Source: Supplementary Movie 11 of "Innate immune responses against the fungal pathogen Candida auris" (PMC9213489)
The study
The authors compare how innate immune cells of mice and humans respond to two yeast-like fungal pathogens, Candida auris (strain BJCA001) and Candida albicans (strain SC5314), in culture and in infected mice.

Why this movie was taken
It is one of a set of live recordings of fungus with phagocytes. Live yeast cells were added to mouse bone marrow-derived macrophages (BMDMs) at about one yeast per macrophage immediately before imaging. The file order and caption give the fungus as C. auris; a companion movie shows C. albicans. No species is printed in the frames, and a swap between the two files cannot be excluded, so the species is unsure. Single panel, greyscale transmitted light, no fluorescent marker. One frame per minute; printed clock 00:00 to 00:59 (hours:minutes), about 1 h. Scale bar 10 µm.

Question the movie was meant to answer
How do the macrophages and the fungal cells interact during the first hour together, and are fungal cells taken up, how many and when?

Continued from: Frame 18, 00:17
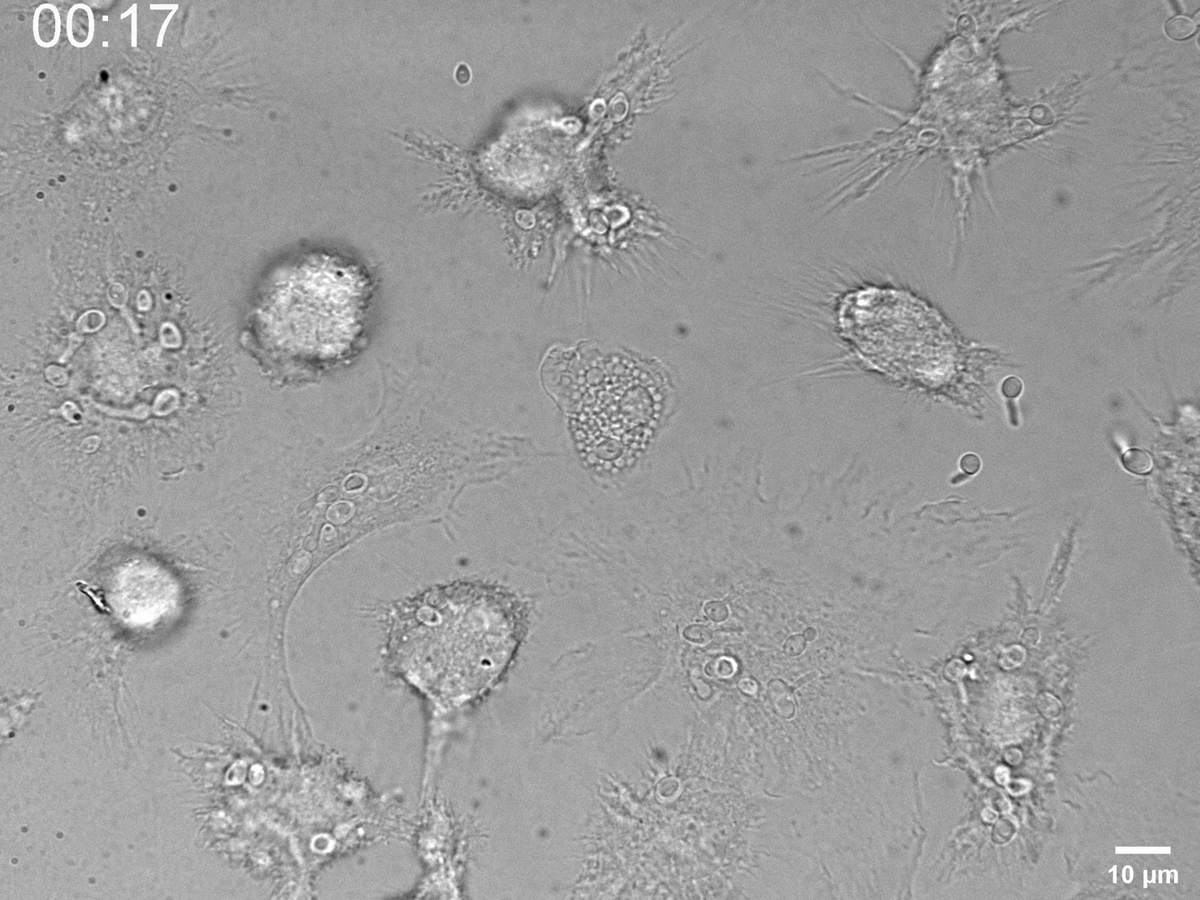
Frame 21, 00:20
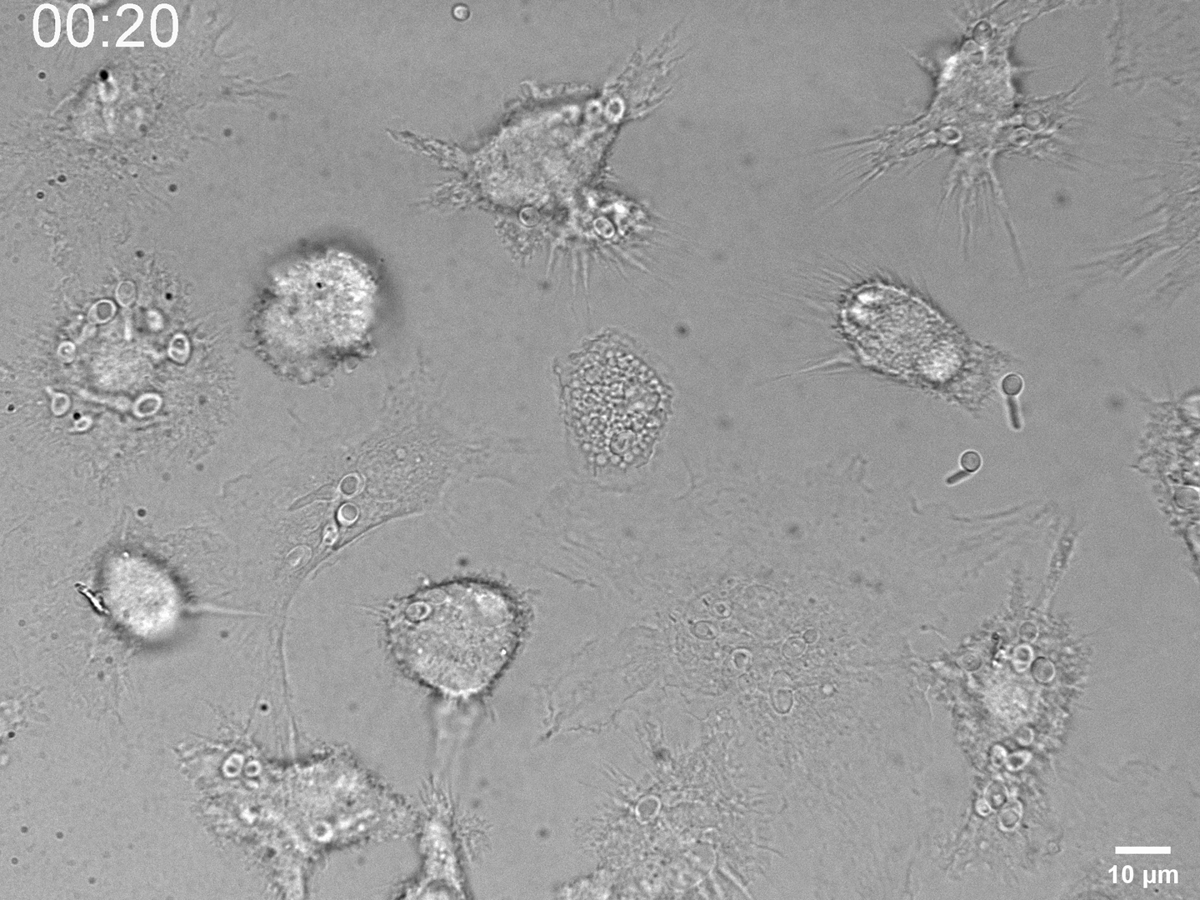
Macrophages are still capturing yeast while fungal growth begins to challenge containment. At the right-hand edge, a macrophage takes in the refractile yeast that had clung to a short process at its margin since the first frame. A bright, out-of-focus projection rises from this yeast by 00:17. The macrophage's sheet then surged over it at 00:18, and by 00:19 a yeast-like body lay about 10 µm further in, with the marginal one gone. This was probably uptake by actin-driven wrapping after some 17 minutes of attachment, which is slow: macrophages in another study engulfed 98% of *C. albicans* yeasts within 15 minutes of contact (PMC3305454).

In the thin macrophage, the tapered projection beside a yeast is now sharp and roughly 9 µm long. It can be followed back as a shorter projection in the same place, so it is probably a germ tube growing inside the cell, although its phagosome membrane adds to the outline. The two free yeasts' tubes lengthened by about 1 µm in three minutes, a plausible germ-tube rate, which strengthens the case for *C. albicans*. The spiky macrophage's spikes and ruffled edge now come within 1–2 µm of the upper one, without moving it.

The refractile yeast in the broadly spread central macrophage has dimmed along with its neighbours, which is probably focus, as it was among its catches already.

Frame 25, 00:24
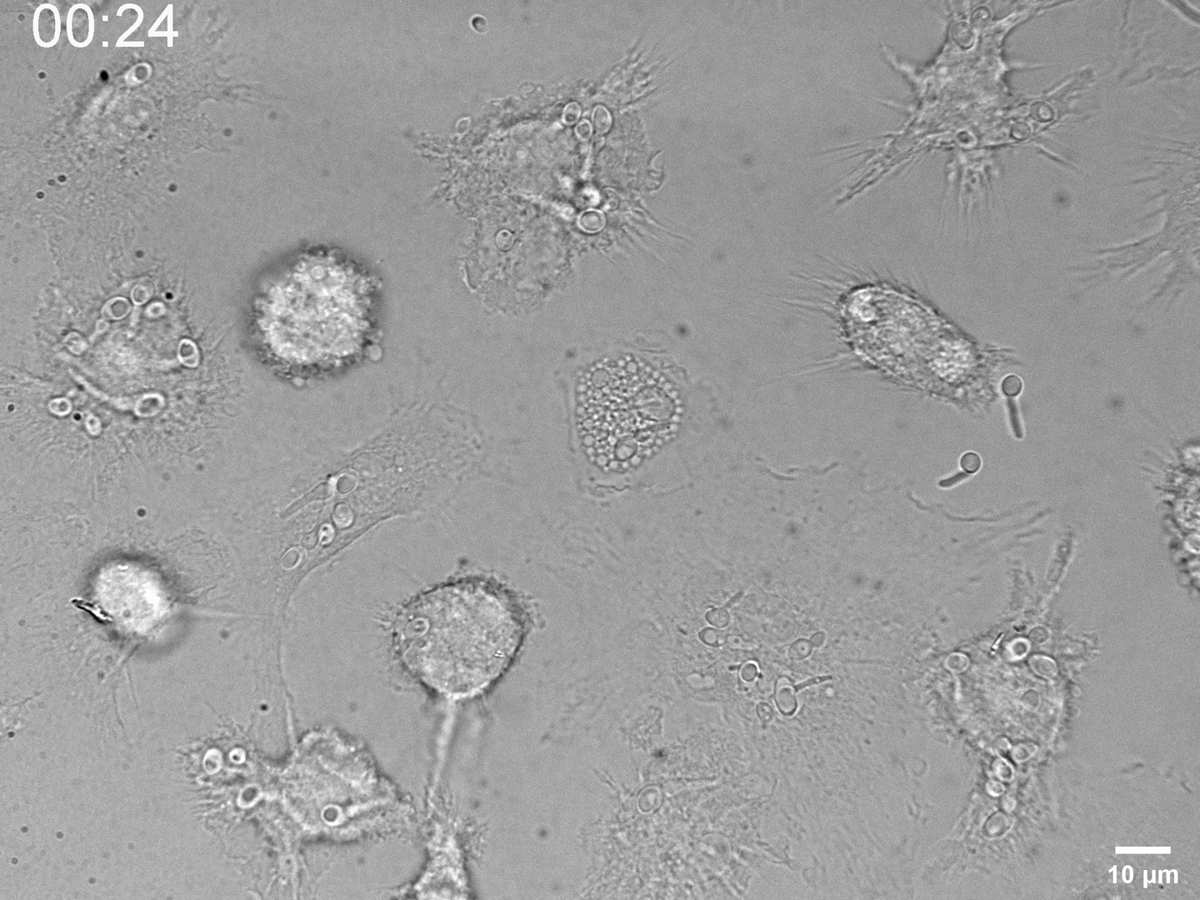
The fungus keeps filamenting, and macrophages that have caught it are not visibly stopping it. The two free yeasts' tubes lengthen by roughly 1–1.5 µm in four minutes (the upper to about 7–8 µm) and stay narrow. This steady tip growth makes germ tubes, and hence *C. albicans*, more likely. In the broadly spread central macrophage, several yeasts now bear similar projections; sharper focus probably exposed tubes that were already there. The thin macrophage's tapered projection remains joined to its yeast and has reached about 11 µm, supporting an intracellular germ tube, though its phagosome membrane may add to the outline.

The upper macrophage changes most: from 00:22 it pushes out a broad thin sheet, probably by Arp2/3-driven actin growth, and its lower yeast now lies within it while others cluster near its centre. The vacuole-filled macrophage also extends a thin skirt.

Closeness still does not guarantee capture: the spiky macrophage's spikes come within a micrometre or two of the upper free yeast without wrapping or moving it.

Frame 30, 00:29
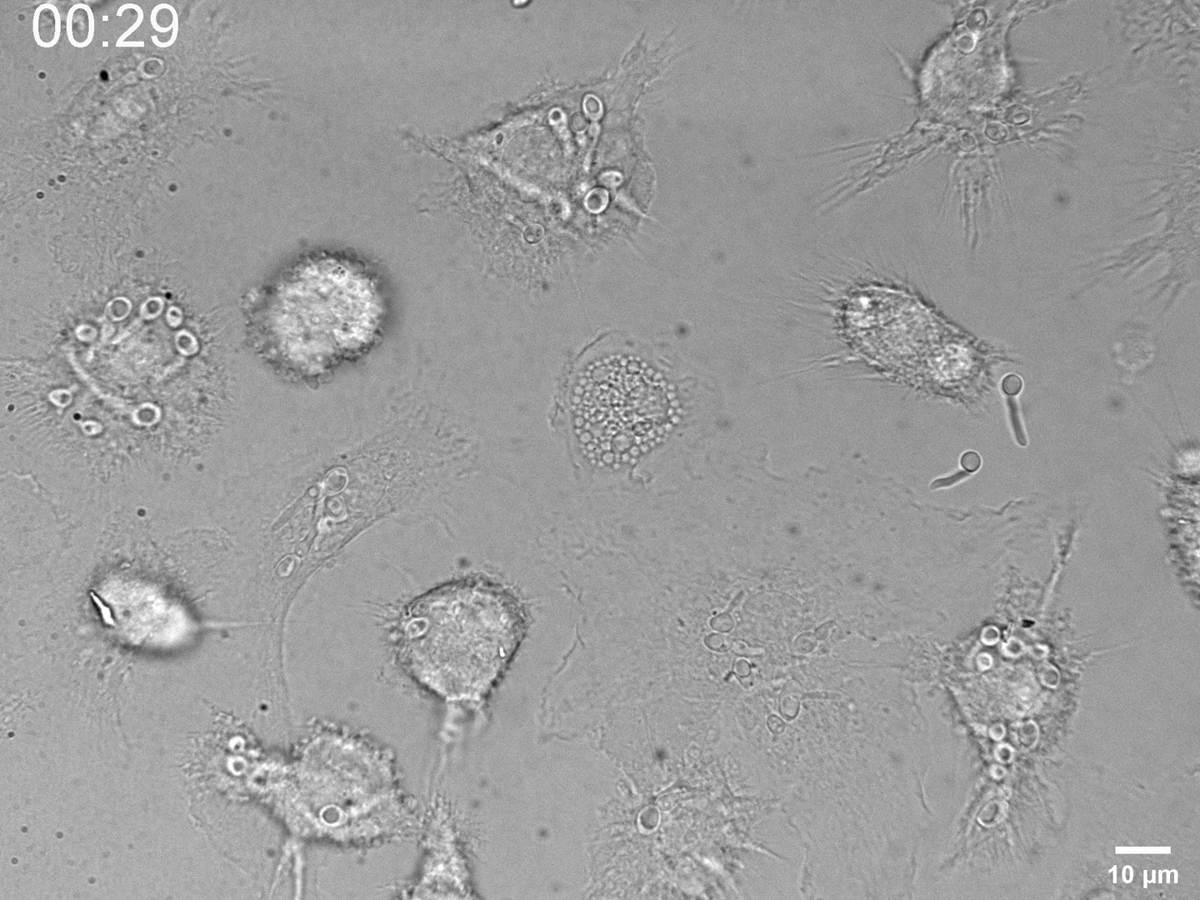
Macrophages are pulling their spread edges back and thickening around their catches, while the fungus keeps filamenting. The upper macrophage's broad sheet proves short-lived: its edge draws in, mostly during the last two minutes, leaving an angular cell. Several of its yeasts now show narrow projections directed through the cytoplasm, probably germ tubes that were already present and have become sharper with cell thickness and focus. The upper-right macrophage rounds up and draws its paired yeasts about 4 µm inward, and the lower-left one gathers its cluster closer. Actomyosin contraction probably drives these retractions.

The two free yeasts' tubes gain about 1.1 and 1.6 µm, roughly 0.2–0.3 µm per minute, which still favours *C. albicans*. The upper yeast stays uncaptured beside the spiky macrophage. In the granular macrophage, the longest ridge runs without a break from the bud of the pair wrapped at 00:02. Bud and tube together have grown from about 5 µm at 00:08 to about 16 µm, near 0.3 µm per minute, so this is most simply a germ tube keeping the pace of the free ones inside the cell. Tight phagosome membrane may thicken its outline, and other tubes overlap its far end. No macrophage visibly bursts or expels a yeast, so captured fungus remains held but apparently not stopped.

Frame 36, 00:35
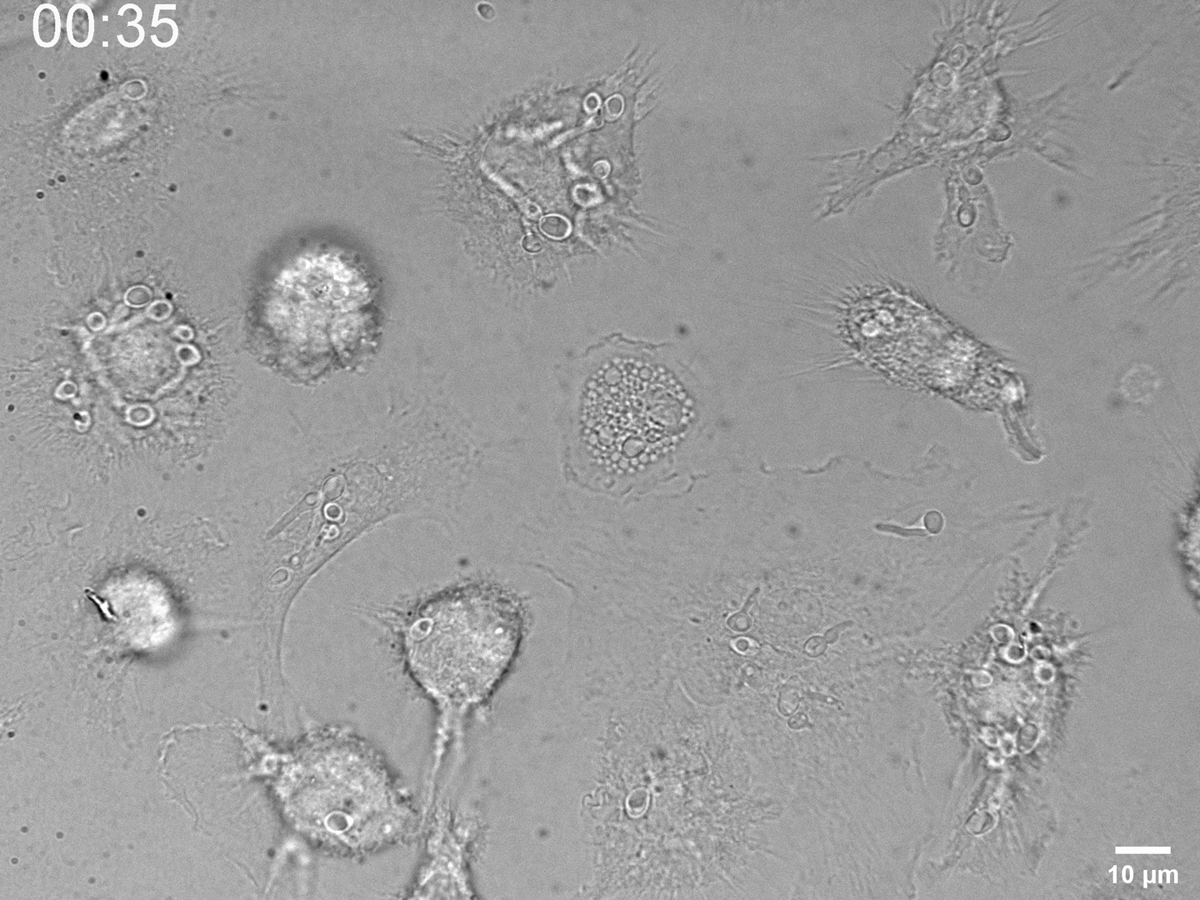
Macrophages have now probably captured both of the tube-bearing yeasts that lay free near the spiky cell. The broadly spread central macrophage acts first: at 00:32 ruffles surge over the lower yeast and then subside within a minute. By 00:35 that yeast lies roughly 13 µm away, behind the macrophage's margin, which suggests wrapping followed by inward transport. Its tube is more than 2 µm longer than at 00:29, so capture has not visibly stopped growth.

The spiky macrophage's edge hovers about 1 µm from the upper yeast until 00:34. Between 00:34 and 00:35 it extends a sleeve over the mother cell and most or all of the tube, probably by actin-driven zippering; closure is unproven. The long delay may simply mean that firm contact came late, or that receptor signalling stayed below threshold. Before capture, this tube's outline had gained only about 0.5 µm since 00:29 as its tip curved and lifted from focus, so slower growth and tilting cannot be separated.

The upper-right macrophage pushes out a new lobe carrying a yeast. The granular macrophage's tubes now nearly frame its nucleus, some gently curved and several overlapping at the corners. In the upper macrophage, mother yeast, rounded bud and long ridge can be seen in line from 00:32, which makes that ridge a probable germ tube too.

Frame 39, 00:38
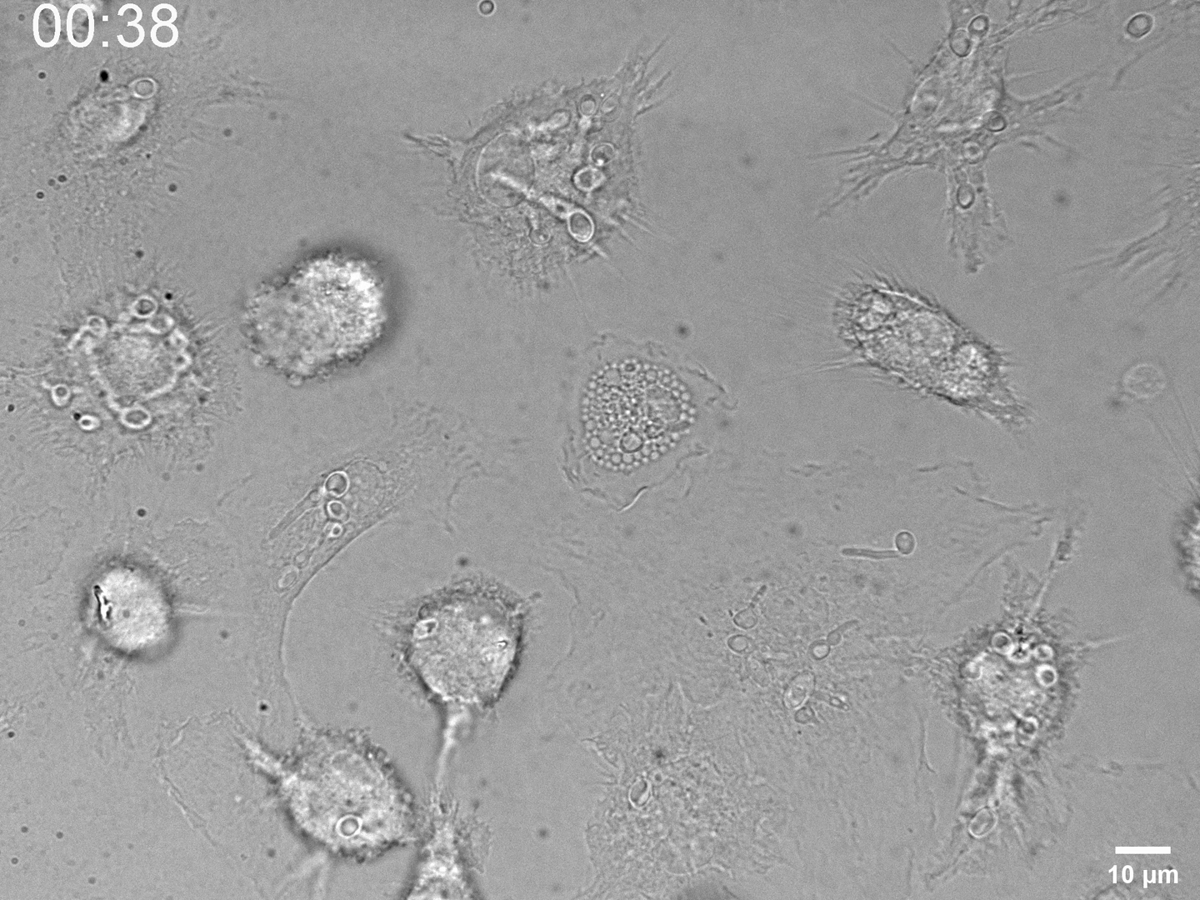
Macrophages are now hauling their latest catches inward. The spiky macrophage retracts its sleeve by 00:37, leaving a tapered rear edge, and a yeast-like body appears about 8 µm deeper, in the cell body. That supports uptake, probably driven by actomyosin contraction, though sealing remains unproven. The broadly spread macrophage draws its germ-tube-bearing yeast another 6 µm or so inward. The tube is roughly 1 µm longer, so holding or engulfing the yeast has not visibly stopped its growth.

In the upper macrophage, the long ridge stays lined up with its bud and mother yeast while the mother shifts about 5 µm toward the cell margin. This supports an intracellular germ tube, although phagosome membrane may add to its outline. A rounded neighbour spreads a lobe on one side, without a clear catch.

New fungus still arrives: another ovoid yeast appears beside the upper-right macrophage's processes at 00:38, and a small yeast-like body lies near the upper macrophage.

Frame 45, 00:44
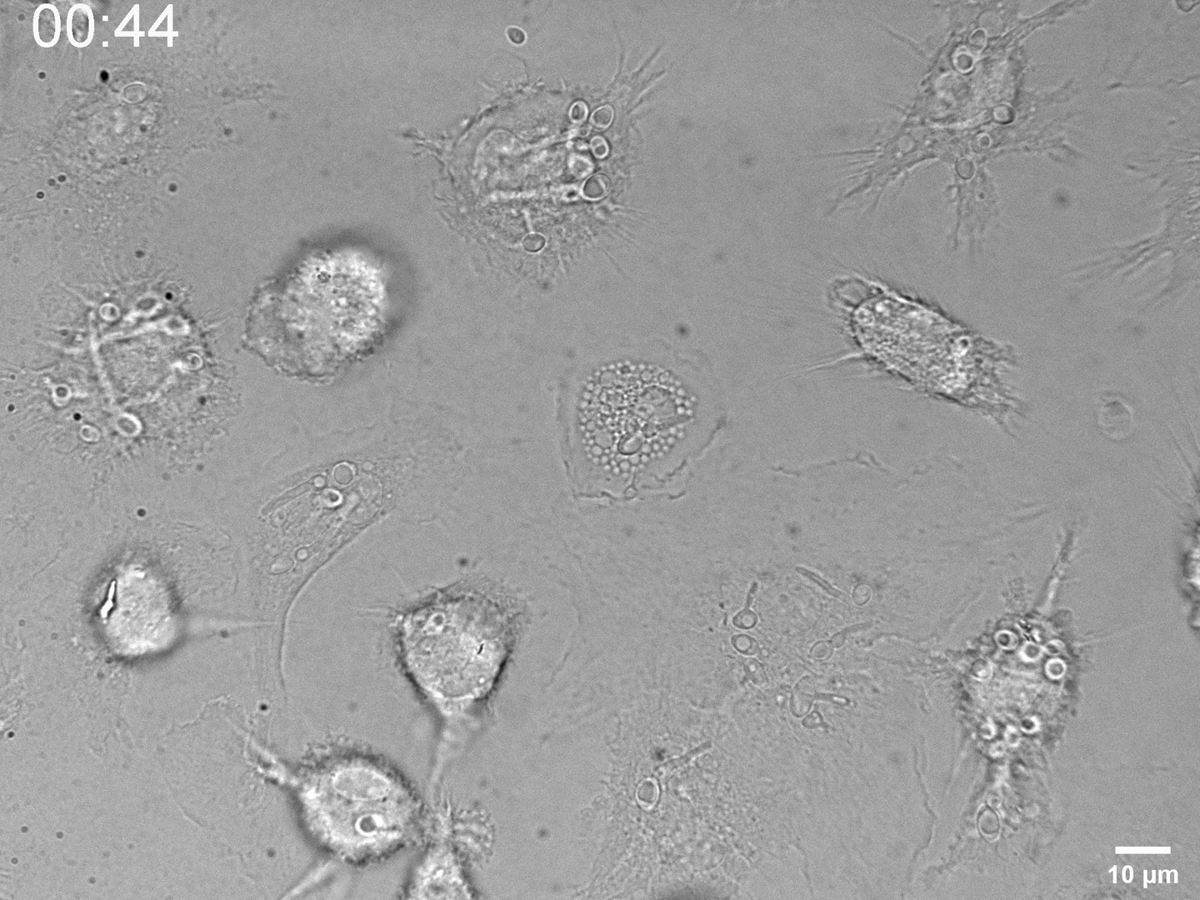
Macrophages are actively turning and repositioning filamenting fungus, and this movement makes the germ tubes easier to recognise. In the upper macrophage, the long ridge, its bud and its mother yeast swing together into a new orientation, the yeast moving about 7 µm. Moving as one stiff unit of about 20 µm in all fits an enclosed germ tube better than stretched membrane alone. In the thin macrophage, two adjoining yeasts separate to about 11 µm by 00:41, show short projections, then draw together again by 00:44. Opposing dynein and kinesin pulls on their phagosomes could cause this, with cell contraction contributing.

The broadly spread macrophage hauls its tube-bearing yeast another 12 µm or so inward. In the spiky macrophage, a yeast-like ring sharpens between the nucleus and the rear from 00:42. It is probably the yeast taken at 00:35, with a blurred bright streak beside it that may be its tube.

The granular macrophage's ridges are now straight and meet at angles, the longest about 18 µm including its bud, so several rigid tubes overlapping fit better than one bent filament. No macrophage visibly bursts. The yeast beside the upper-right macrophage drifts off uncaught.

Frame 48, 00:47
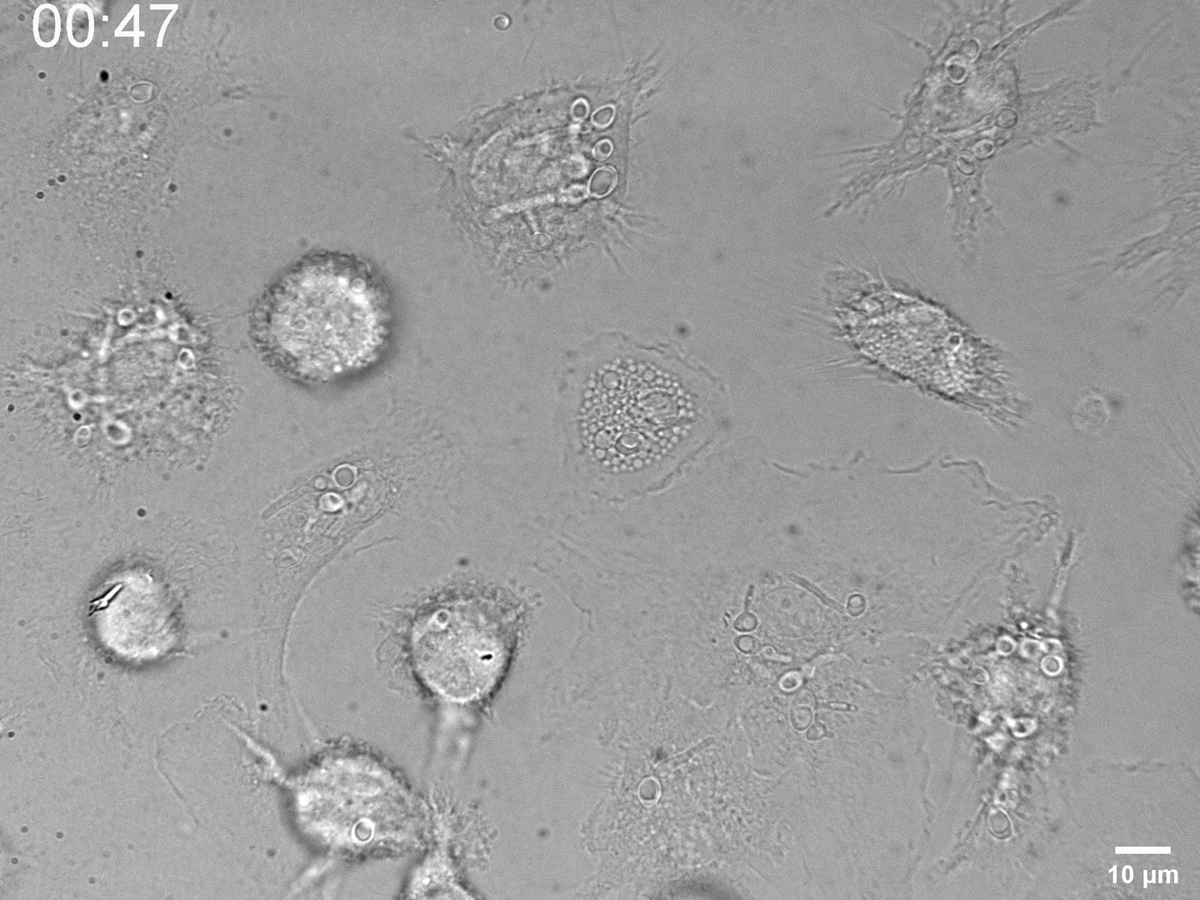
Macrophages keep reshaping around filamenting yeasts, and none visibly kills or releases its catch. The broadly spread macrophage shifts one tube-bearing yeast roughly 8 µm toward its other filamented yeasts, with the tube trailing behind. This fits motor-driven phagosome transport, possibly helped by cell contraction. The same cell's very thin margin probably also advances: a wavy ruffle now reaches the upper process of the lower-right macrophage.

The upper-right macrophage pushes a broad sheet out between its spikes, mostly in the last two minutes, and draws its two upper yeasts about 3 µm inward. The rounded neighbour does the opposite, withdrawing its lobe and becoming nearly circular, probably through cortical actomyosin contraction. It still shows no clear catch.

The thin macrophage's tube persists without obvious lengthening, but three minutes predicts only about 1 µm; in the spiky macrophage only the yeast's ring stays clear. The granular macrophage's ridges look broken and the upper macrophage's lower yeast is no longer distinct; tilting or focus could explain both. A yeast above the upper macrophage drifts on uncaught.

